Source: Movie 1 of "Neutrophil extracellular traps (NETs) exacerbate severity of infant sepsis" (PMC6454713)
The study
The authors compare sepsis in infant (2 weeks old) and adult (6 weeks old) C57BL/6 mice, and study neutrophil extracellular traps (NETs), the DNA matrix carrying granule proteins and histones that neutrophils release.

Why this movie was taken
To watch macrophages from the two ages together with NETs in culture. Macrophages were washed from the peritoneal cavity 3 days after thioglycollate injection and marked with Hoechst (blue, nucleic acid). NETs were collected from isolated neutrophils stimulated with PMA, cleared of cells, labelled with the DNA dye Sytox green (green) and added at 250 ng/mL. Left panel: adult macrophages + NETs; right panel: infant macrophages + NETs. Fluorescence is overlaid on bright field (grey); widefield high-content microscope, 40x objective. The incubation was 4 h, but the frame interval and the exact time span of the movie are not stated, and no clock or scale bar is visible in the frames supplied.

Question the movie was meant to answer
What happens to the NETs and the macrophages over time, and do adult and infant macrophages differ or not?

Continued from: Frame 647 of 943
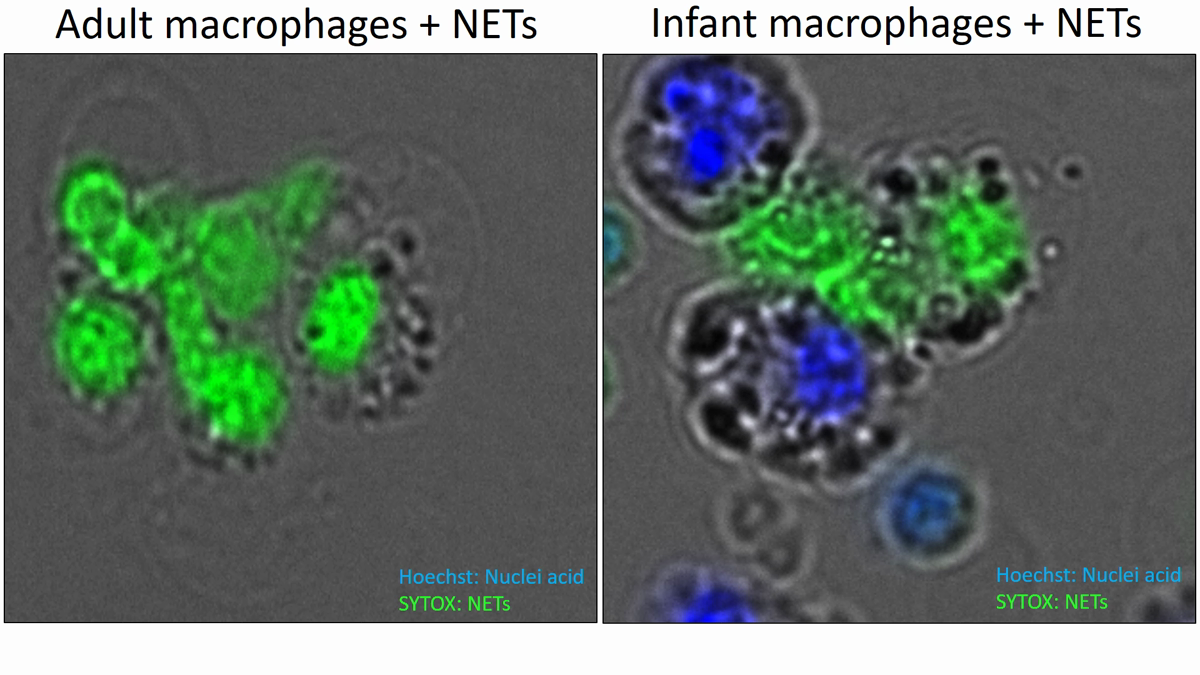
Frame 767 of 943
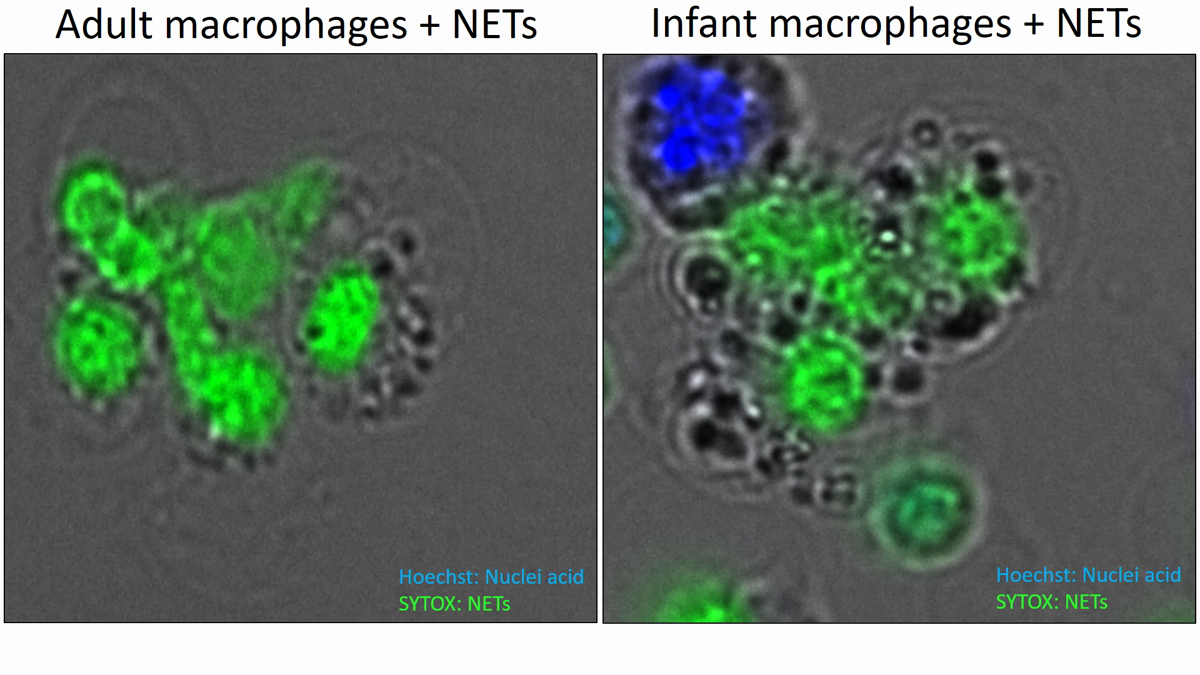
Lytic death now takes the lower infant macrophage, leaving the upper one as the last intact large cell against the NET. The rupture is abrupt and early: the lower cell loses its border, its nucleus passes through mixed staining as Sytox replaces Hoechst, and its cytoplasm falls apart into separate dark vacuoles. These persist as rounded bodies, so the plasma membrane probably failed before most vacuole or droplet boundaries did. The nucleus stays round and compact. A faint Sytox haze spreads well beyond the cell as it ruptures, then disperses over several images, so soluble nucleic acid probably leaks away rather than the nuclear DNA being expelled as a lasting trap.

A macrophage at the lower field edge, with no NET visible on the part in view, turns Sytox-positive just before the lower cell does. The separate rounded cell gains Sytox more slowly, suggesting a gradual leak. This again fits diffusible NET components or light stress as well as direct contact.

The upper macrophage still excludes Sytox, though its NET-facing edge becomes more angular, perhaps through adhesion. The NET itself keeps its extent, so clearance is still not evident. The adult panel is unchanged.

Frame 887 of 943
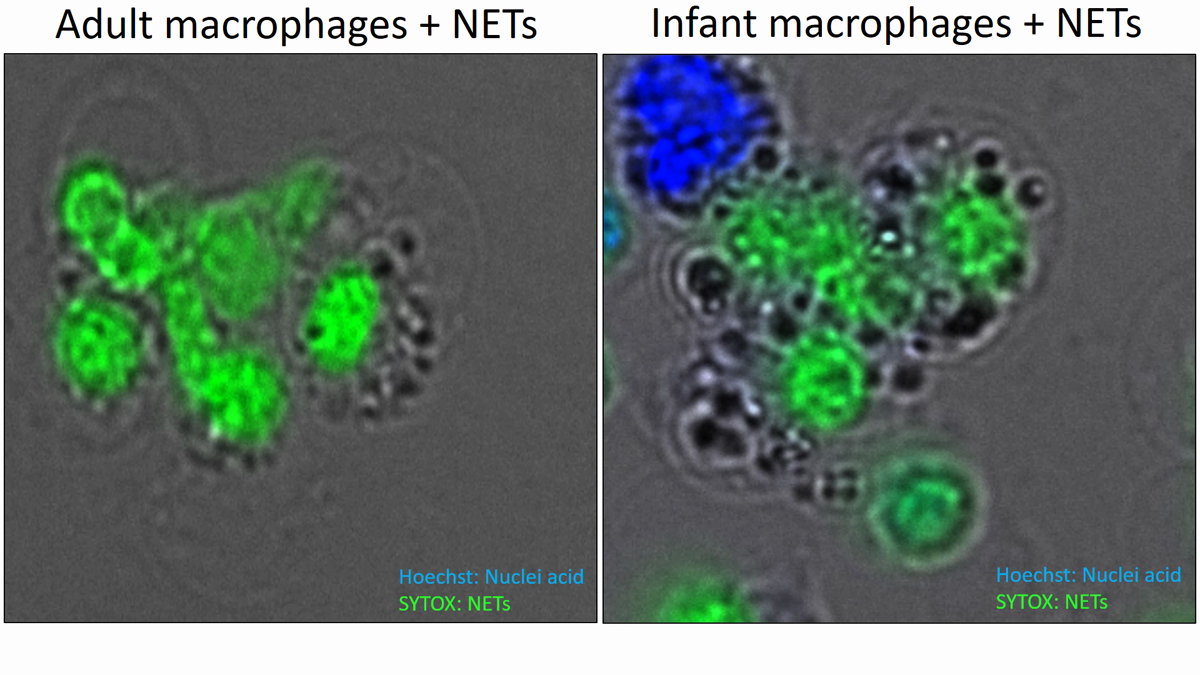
The last intact infant macrophage beside the NET begins to fail, and the first trace of Sytox enters its nucleus. Late and abruptly, the cell loses its smooth, refractile border, pulls back from the NET, and leaves coarse granules and a round vesicle or bleb at its margin. In the same image its Hoechst starts to dim and faint Sytox appears across the nucleus. Similar border loss and dimming preceded or accompanied rupture in its neighbours, so this is probably the start of lysis.

Its Hoechst-stained nucleus looks progressively brighter, broader and more uniform before that, but this is weak evidence of swelling. Dead nuclei, empty vacuoles and cell-free areas gain Hoechst signal over the same period, so display scaling or background dye has probably changed and merged the pale nucleus with the compact body lying over it. As the nucleus dims at the end, that body stands out again.

The angular, NET-facing edge I noted earlier is gone, so it was not a stable adhesion. The separate rounded cell becomes slightly more Sytox-stained, consistent with a continuing slow leak. The dead cells' vacuoles and the NET persist, so clearance is still not evident. The adult panel is unchanged.

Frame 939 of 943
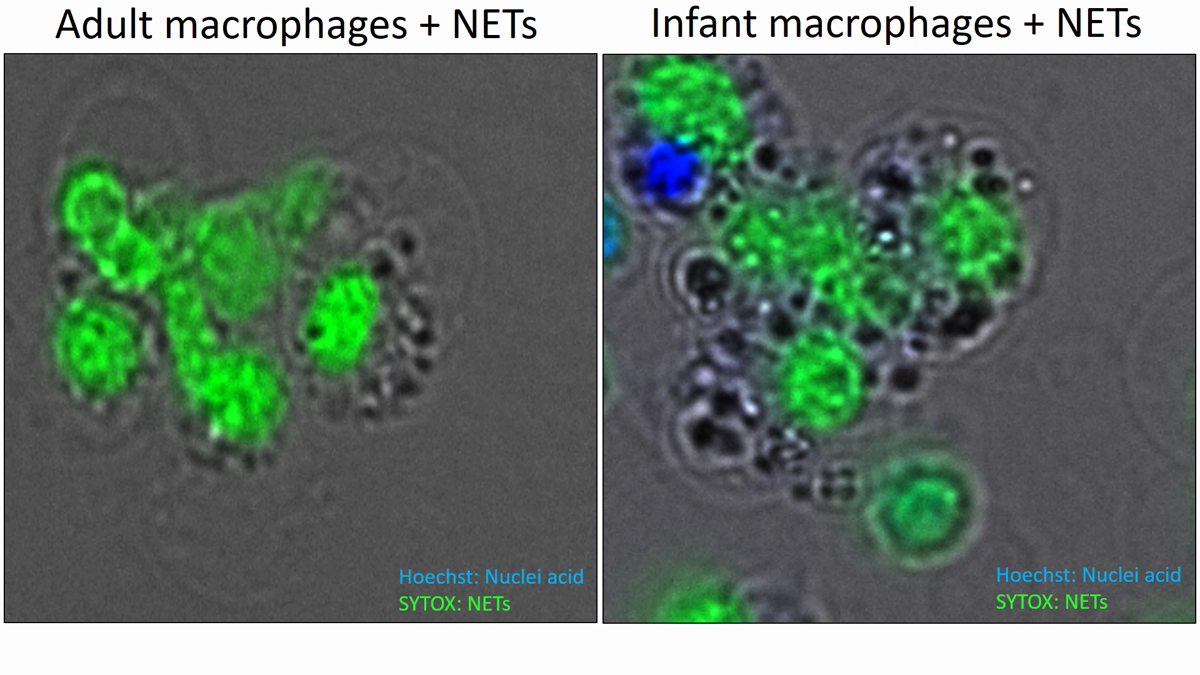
The last large infant macrophage beside the NET now lyses, confirming that its earlier border loss was pre-lethal injury. Early and abruptly, its main nucleus exchanges Hoechst for Sytox, and the field then barely changes. The compact DNA body at its lower edge keeps Hoechst and excludes Sytox to the end, with mixed staining only where the two meet. This brighter body had stayed with the macrophage, within its outline and overlapping the paler nucleus, from when the NET strand was being drawn out. A second nucleus in the same ruptured cytoplasm should also stain, so it is probably a separate cell: one engulfed and still sealed in a vacuole, or one stuck above or below. A faint Hoechst-stained bleb at the margin fades late, perhaps by leaking.

The NET still persists, and the adult panel is unchanged. In these fields, macrophages of both ages engage NETs and die by lysis without clearing them. Without time-matching or NET-free controls, neither relative speed nor NET causation is settled.

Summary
NETs are sticky neutrophil DNA carrying histones and proteases. Macrophages normally engulf and digest them, but here they hold them, remodel them and then die. No clock is shown, so times are frame numbers. The panels play in turn: the adult sequence (67 distinct images) stops at frame 333, and the infant one (122) starts at 337.

Adult macrophages hold the NET through frame 183 while the cluster shifts and the DNA opens into a band, probably through cortical pulling or cell rolling. Between frames 263 and 283 the lower cell and then the fourth cell lose their borders and both admit Sytox; by 317 all visible nuclei have. Pale ballooned envelopes around compact nuclei indicate lytic death.

Among infant cells, one macrophage vacuolates, draws the NET onto or into itself and lyses near frame 513. The small cell at the NET follows near 633, the lower macrophage near 663 and the upper one near 890. Vacuoles outlast their cells. NET DNA persists in both panels.

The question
The movie answers partly. Macrophages of both ages contact and rearrange NETs, then lose membrane integrity without visibly clearing them. Before the first death, the displayed Sytox total of the NET does not fall in either panel and its area grows slightly (adult to frame 273, infant to 507). Apparent uptake is clearest in one infant cell, but widefield images cannot prove it is internal. Lysis releases a faint Sytox haze that disperses within a few images, which looks like leaking nucleic acid rather than a lasting macrophage trap. Once nuclei stain, NET loss or trap release is hard to measure.

Both ages share the same broad outcome, lytic death. Infant cells vacuolate more obviously and die one by one over about 75 images; the adult cells fail within about ten. A few cells, unequal NET loads and unstated intervals cannot establish an age difference. Without NET-free controls, NETs are not proven to be the cause.

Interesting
First, cells without visible NET also fail. In the infant field, an edge cell and a separate cell leak slowly, the edge cell before the small cell at the NET, and a lower-edge macrophage lyses just before its NET-bound neighbour. The adult fourth cell is weaker evidence, because it touched the NET's tongue before it died. Soluble histones or proteases, or light stress, could explain this; free histones lyse mouse macrophages without gasdermin D, and adding DNA protects (PMC9224270). I am confident of the staining, not the cause. Test NET-free illuminated wells, DNase-treated NETs, and histone or elastase blockade.

Second, the flanking and lower infant macrophages develop large vacuoles before rupture, and these survive it. They could be swollen endolysosomes, macropinosomes or lipid droplets. I am confident of the sequence, unsure of their identity. Test with LysoTracker, dextran and lipid dyes, and compare gasdermin D- or NINJ1-deficient cells to define the lysis.

Third, a compact Hoechst-positive body stays Sytox-negative beside the lysed upper infant macrophage's nucleus at frame 939. It had stayed within that cell's outline since about frame 403, which favours an engulfed cell sealed in a vacuole, though one stuck above or below is possible. I moderately favour a separate membrane around it. Confocal stacks with membrane, LAMP1 and neutrophil markers would decide.

